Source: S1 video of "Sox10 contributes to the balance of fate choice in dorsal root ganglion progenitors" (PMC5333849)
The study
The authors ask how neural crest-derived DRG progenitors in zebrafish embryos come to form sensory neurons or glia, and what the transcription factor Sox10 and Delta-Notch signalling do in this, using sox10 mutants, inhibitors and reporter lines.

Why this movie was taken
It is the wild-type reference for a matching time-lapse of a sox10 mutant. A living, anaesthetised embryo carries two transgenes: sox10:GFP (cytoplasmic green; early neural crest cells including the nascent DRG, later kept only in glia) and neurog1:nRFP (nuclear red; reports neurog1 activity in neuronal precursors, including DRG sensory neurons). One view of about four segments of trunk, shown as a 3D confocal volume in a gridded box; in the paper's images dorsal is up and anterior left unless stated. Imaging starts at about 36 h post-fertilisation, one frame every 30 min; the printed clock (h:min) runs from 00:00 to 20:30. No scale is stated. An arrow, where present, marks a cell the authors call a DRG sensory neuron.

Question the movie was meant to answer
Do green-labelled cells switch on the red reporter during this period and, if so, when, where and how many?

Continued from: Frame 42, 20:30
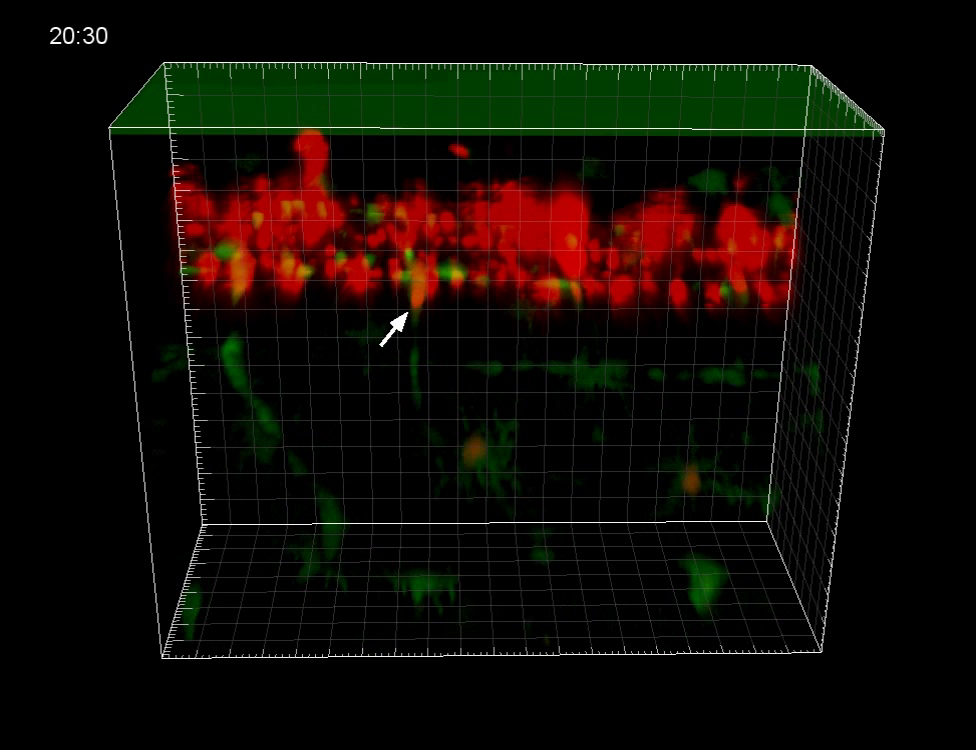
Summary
Neural crest cells settle beside the spinal cord as DRG progenitors. A few become sensory neurons, while others remain glial along the nerves. In other work, Neurogenin1 drives the neuronal choice, Notch restrains it, and only two to five neurons form per zebrafish ganglion by the end of embryogenesis (PMC3438120); this movie reports only the reporters.

At 00:00 (about 36 h) the GFP-positive groups at DRG level lack distinct nRFP nuclei. A row of probable ventral cord neurons, two of them already faintly labelled, then gains nRFP, brightening first anteriorly. The first DRG group has an overlapping nRFP spot from about 00:30, distinct by 05:00 and filling most of the compact ganglion by 14:30, but it appears and swells with the row and at its level. The row and this body vanish and return at 05:30–06:00 because the embryo moves. In the second group, nRFP at the row's level from about 02:00 is probably a neighbouring cord neuron; a separate signal rises inside the GFP-filled body from about 14:00 and forms a strong, elongated nucleus by 20:30. GFP persists alongside it, as expected if the cell inherits GFP while accumulating nuclear reporter. The fourth group gains nRFP in the dorsal half of its GFP-positive cell over the same hours. The third group shows no convincing switch.

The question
Yes: at least one GFP-positive DRG cell very probably switches on the neurog1 reporter. In the second ganglion, nRFP is just resolvable by 14:30 (50.5 h), is separate by 15:30, is arrowed from 16:00 and strengthens to 20:30; comparing 13:00 with 17:30 and 20:30 shows the change. Ventral pigment-like cells keep a steady signal meanwhile, so the rise is not a display effect. The fourth ganglion is a plausible second case, from about 14:00. The first may be an earlier case, but a cord neuron at another depth is not excluded. That makes one well-supported and two possible switches, each apparently involving one cell.

The answer is partial. The crowded cord row, single viewpoint, 05:30 displacement and few segments prevent a firm count. Reporter onset lags transcription, and this movie alone tests neither Sox10 nor Notch.

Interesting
1. The second and fourth ganglia may switch within about an hour of each other while the third, between them, does not. Local signalling or progenitor number could set each ganglion's timing, rather than simple anterior-to-posterior order. Confidence is low to moderate: the fourth group's nRFP lies slightly dorsal to the cord row, whereas the arrowed nucleus, like the arrowed ones in the matching sox10 mutant movie, lies below it. Single-plane tracking across many segments, with a Notch reporter, would test this.

2. Compact, GFP-bright cells enter or move among cord neurons from about 07:00–07:30 and extend processes after 16:30. They could be oligodendrocyte precursors spreading through the cord; elsewhere such sox10-positive precursors reach sensory axons from 48 h (PMC9207214). Their motility is fairly clear, their identity only probable. An olig2 reporter and optical sections would test it.

3. The ventral dual-signal cell below the second ganglion moves, elongates and by about 10:30 becomes stellate, then stays stellate to 20:30. It is probably a differentiating pigment cell, perhaps a xanthophore, whose autofluorescence mimics co-expression. Its steady signal while neuronal nRFP climbs, and the absence of such stellate cells from the matching sox10 mutant movie, fit this, since Sox10 is crucial for pigment-cell fates (PMC5886393). Confidence is fairly high for pigment cell, lower for type. Imaging siblings without nRFP, spectral unmixing and a xanthophore marker would test this; such cells could inflate automated counts of double-positive cells.

